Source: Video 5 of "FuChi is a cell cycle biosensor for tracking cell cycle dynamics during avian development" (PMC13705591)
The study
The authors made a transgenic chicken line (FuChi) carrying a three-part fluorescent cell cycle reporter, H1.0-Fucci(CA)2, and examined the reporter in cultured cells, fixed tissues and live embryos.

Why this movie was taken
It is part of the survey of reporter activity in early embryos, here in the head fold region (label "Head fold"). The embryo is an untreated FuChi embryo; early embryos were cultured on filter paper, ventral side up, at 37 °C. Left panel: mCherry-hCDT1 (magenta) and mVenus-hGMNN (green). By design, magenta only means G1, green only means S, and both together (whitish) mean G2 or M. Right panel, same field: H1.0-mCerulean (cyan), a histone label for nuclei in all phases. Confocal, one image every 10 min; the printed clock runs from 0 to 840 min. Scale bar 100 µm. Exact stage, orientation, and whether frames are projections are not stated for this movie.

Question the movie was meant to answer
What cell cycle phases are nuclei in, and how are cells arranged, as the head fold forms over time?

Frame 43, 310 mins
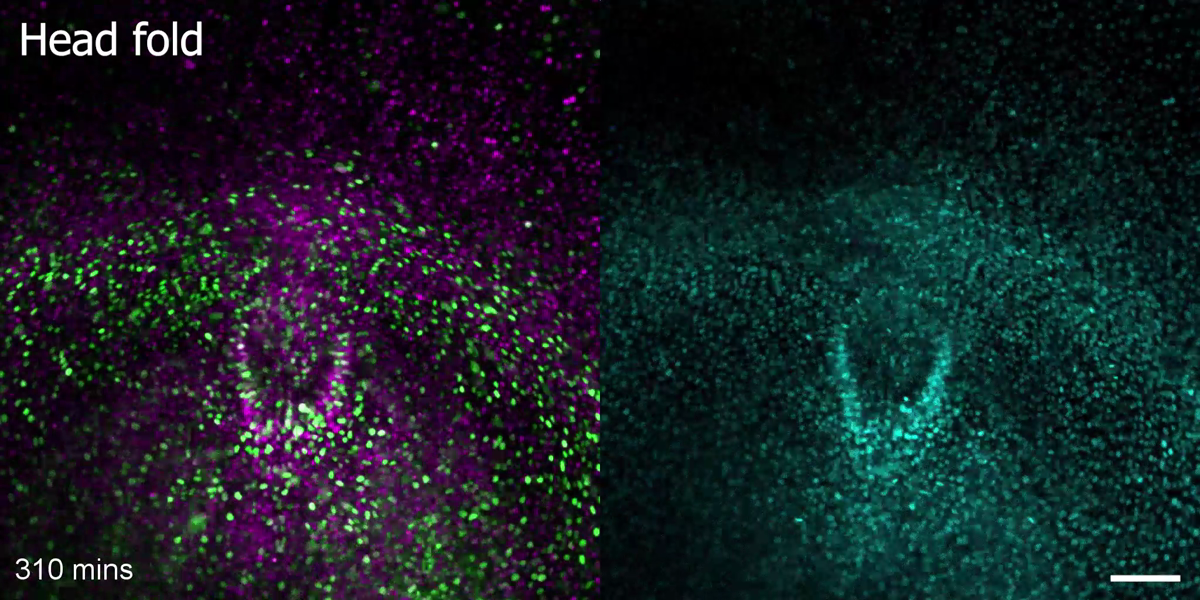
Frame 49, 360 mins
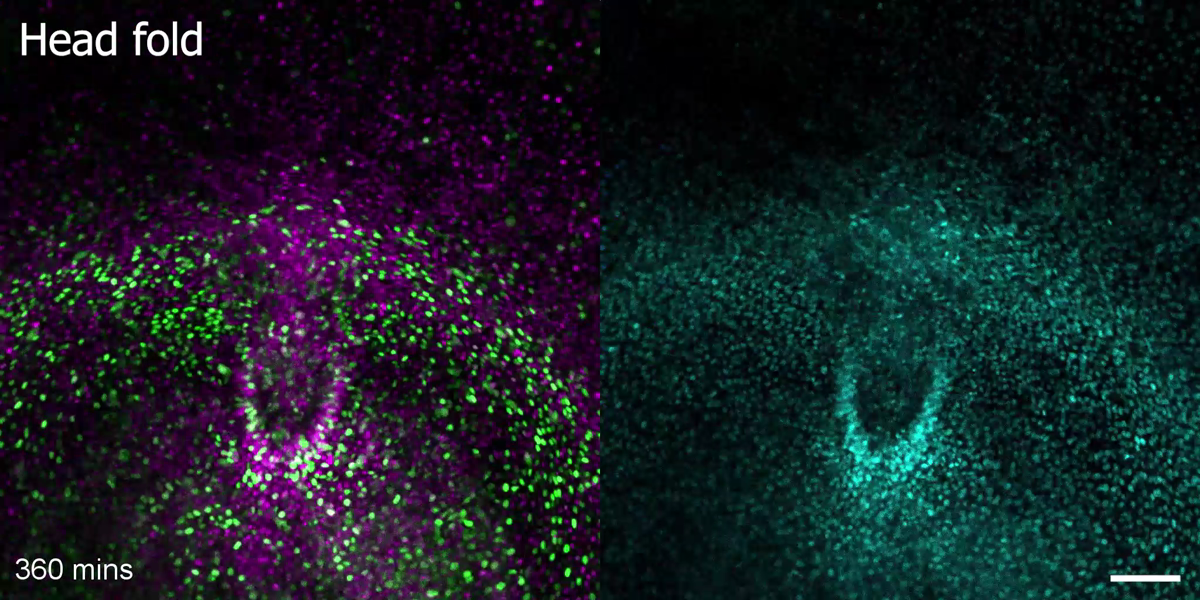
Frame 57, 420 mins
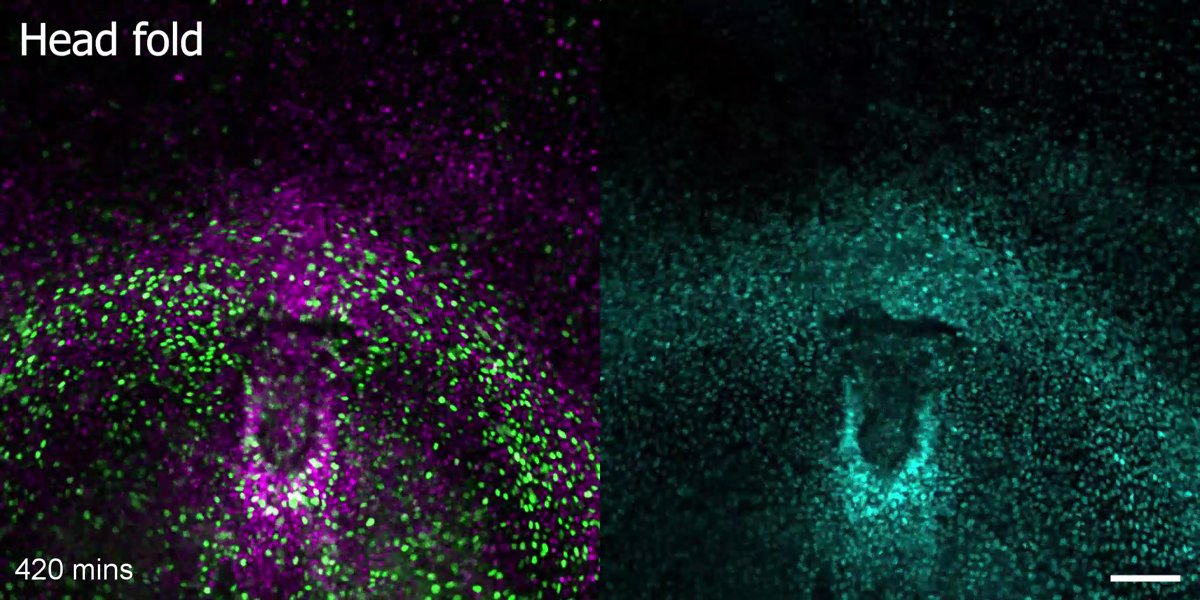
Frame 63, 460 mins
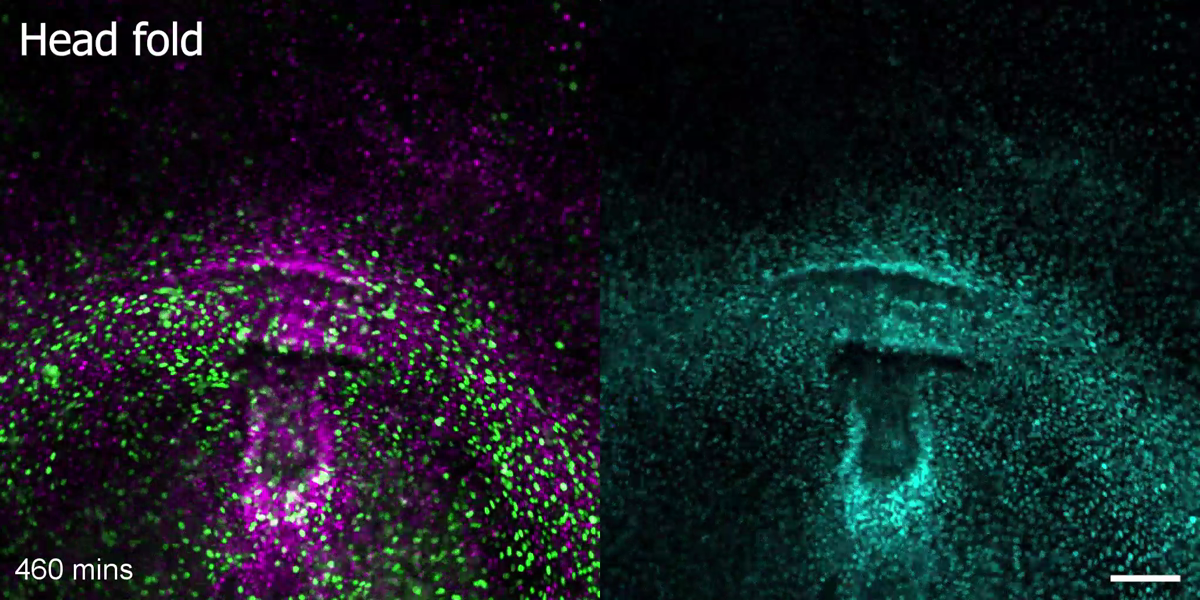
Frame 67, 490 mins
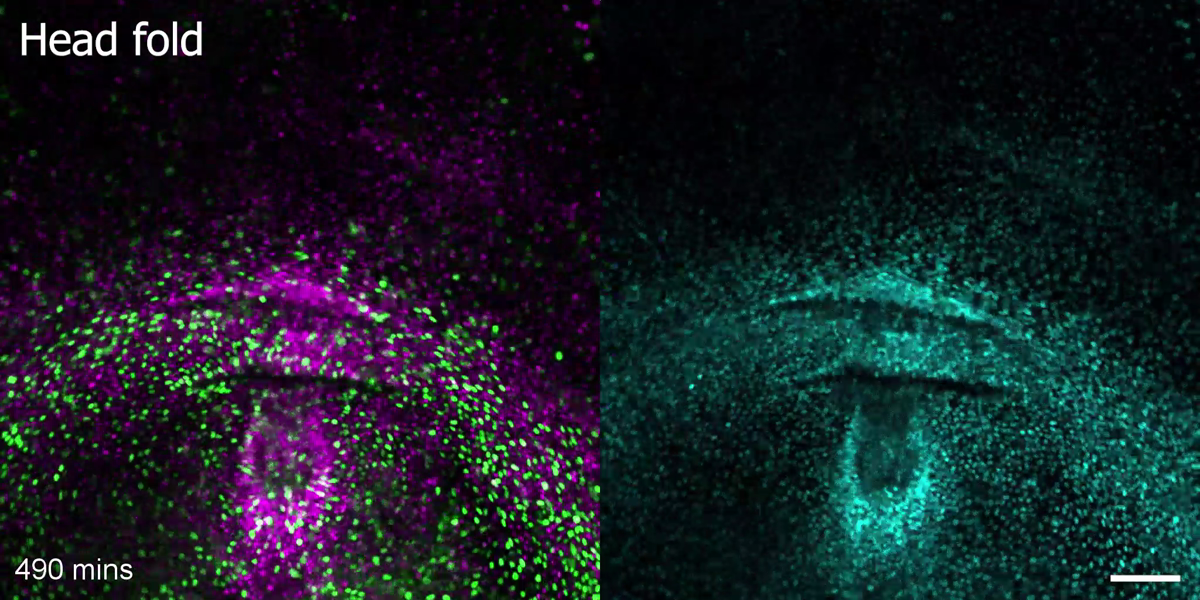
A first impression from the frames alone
One continuous G1-biased midline is divided by the slit, and its front part becomes the compact G1-rich mound. Seen: at about 280-400 min a CDT1-rich strip runs from the U to the anterior dense tissue. After the slit forms, CDT1-rich tissue lies on both sides of it, and the anterior part ends as a sharply bounded mound with few geminin-only nuclei. Established: in this reporter CDT1 alone marks G1, and axial mesoderm can cycle slowly. Inference: the mound and the midline behind the slit may share an origin (prechordal or axial mesendoderm, or midline endoderm) with a long G1 or cell cycle exit. A G1-rich midline could act as a slow-dividing, stiff seam around which the head fold turns. Layer identity is unknown.

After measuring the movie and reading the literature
G1-rich midline and mound; shared origin unproven
In one chick embryo, a midline stripe and a later mound in the forming head fold are both rich in nuclei marked as being in G1 (the phase before DNA copying), but following the tissue surface does not show that the mound is simply the front end of the stripe.

The lineage claim fails its main test: none of 163 nuclei seeded between 350 and 600 min could be linked to the mound at 840 min. What stands is a cell cycle pattern in one embryo.

The midline of the chick head contains axial mesendoderm, the future prechordal plate and anterior notochord. At 400 min, between the anterior tissue and the U, 39 of 62 midline nuclei carry CDT1 alone, against 30 of 143 and 51 of 143 in the left and right flanks. Scaling mCherry to the histone label preserves the strip difference. From 720 to 840 min the mound has 0.30-0.44 geminin-positive nuclei (n = 25-48 per frame), the neighbouring lip 0.65-0.81. However, mound mCherry/histone is no higher than in the left flank. Near-duplicate frames were removed; saturation and drift do not explain the pattern.

The stripe is not one uniform band. The U is rich in co-labelled nuclei, 0.42-0.83, meaning late S, G2 or M. 'Divided' may also mislead: the slit closes on the bright tissue behind it, from 155 to 81 px. I infer a fold edge, probably the foregut lip, sliding over the midline. Layers are not seen.

Is the mound the front of the stripe? Perhaps in part. Kymograph streaks lead from anterior midline tissue into it. Yet of 51 mound points tracked back to 350 min, only 22 start within the strip's width; single channels give 25, 23 and 13, and most others start to the left. Left-tracked texture changes from S 0.69 to G1 0.71, while the lateral left lip stays S-rich, 60 of 77 then 42 of 64. That could be cells completing their cycle as they converge. It could equally be layer turnover, because the tracked patch loses four fifths of its area and nuclei and points collect on fold edges.

The S4 notochord shows the same G1 bias by ratio; S6's first frame agrees by eye; S11 shows a broad anterior G1-rich crescent. No other movie shows the head fold.

The source paper already reports G1-rich notochord and prechordal/anterior mesoderm, and its reviewer response offers this video as evidence on prechordal plate cells. Figs 4 and 7 could not be opened. Zebrafish notochord Fucci is a precedent. What is left as new is small: the mound's low geminin fraction. G1 length, cell cycle exit and the stiff-seam idea are untested.

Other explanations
R1. First reader's version: one continuous G1 midline divided by the slit, front part becoming the mound (about 15%). For: kymograph streaks; midline-tracked texture stays G1-biased. Against: co-labelled U interrupts it; 26-38 of 51 mound points start outside the strip.
R2. Layer replacement: a different or deeper layer (ventral foregut endoderm, precardiac mesoderm) comes into view as the lip rolls and trackers jump layers (about 20%). For: fivefold area loss; no nucleus followed through; geminin-only tracking disagrees with the other channels (13 against 22-25 of 51). Against: mean match score 0.81-0.86, round-trip error 1-3 px at central mound points, though 9.5-15 px at its edges.
R3. Density, depth or display artefact (about 5%). For: mound mCherry/histone not above left flank. Against: per-nucleus geminin fraction lower at three cut-offs; no saturation or splice.
R4. Lasting cell cycle exit: untested; 0.24-0.34 of mound nuclei are co-labelled, which argues against exit of all cells.

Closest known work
Nearest: PMC13705591 (source; passages, S4 and S6 Figs, reviewer response opened). Same: G1-rich notochord and prechordal/anterior mesoderm. Left as new: per-nucleus counts for strip and mound in this movie and the mound's G1 bias; its origin remains open.
PMC4256085 (opened at notochord passages): zebrafish Fucci, newly formed notochord cells in G1, re-entering S before vacuolation. Differs: species, trunk, no head fold.
PMC9581324 (opened at head passages): chick anterior mesendoderm becomes prechordal plate and anterior notochord; epiblast gathers to the midline. Differs: no cell cycle data in the passages read.
PMC5612254 (opened at passages): ventral neural midline above prechordal mesendoderm; EdU, phospho-H3, p57. Differs: neural, later.
PMC5007377 (abstract only): anterior intestinal portal endoderm as putative heart organiser; only a candidate identity for the lip.

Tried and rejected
Single-nucleus linking: failed, with most tracks lost within 100 min. Repeated frames removed; saturation and brightness drift rejected. Density alone rejected for the strip, not for the mound against its left flank. First tracking job gave no output; rerun. Flank points at the image edge failed round trip (49-71 px) and are unused. Smaller windows gave worse closure (67-73% under 10 px at 28 px windows, 100% at 48 px). Known case: S4 notochord log2 mCherry/mVenus 0.25 to 0.45 at the midline against -0.73 to -0.76 in flanks (frame 60, y 20-139); at streak level (y 180-219) -1.02 against -1.06.

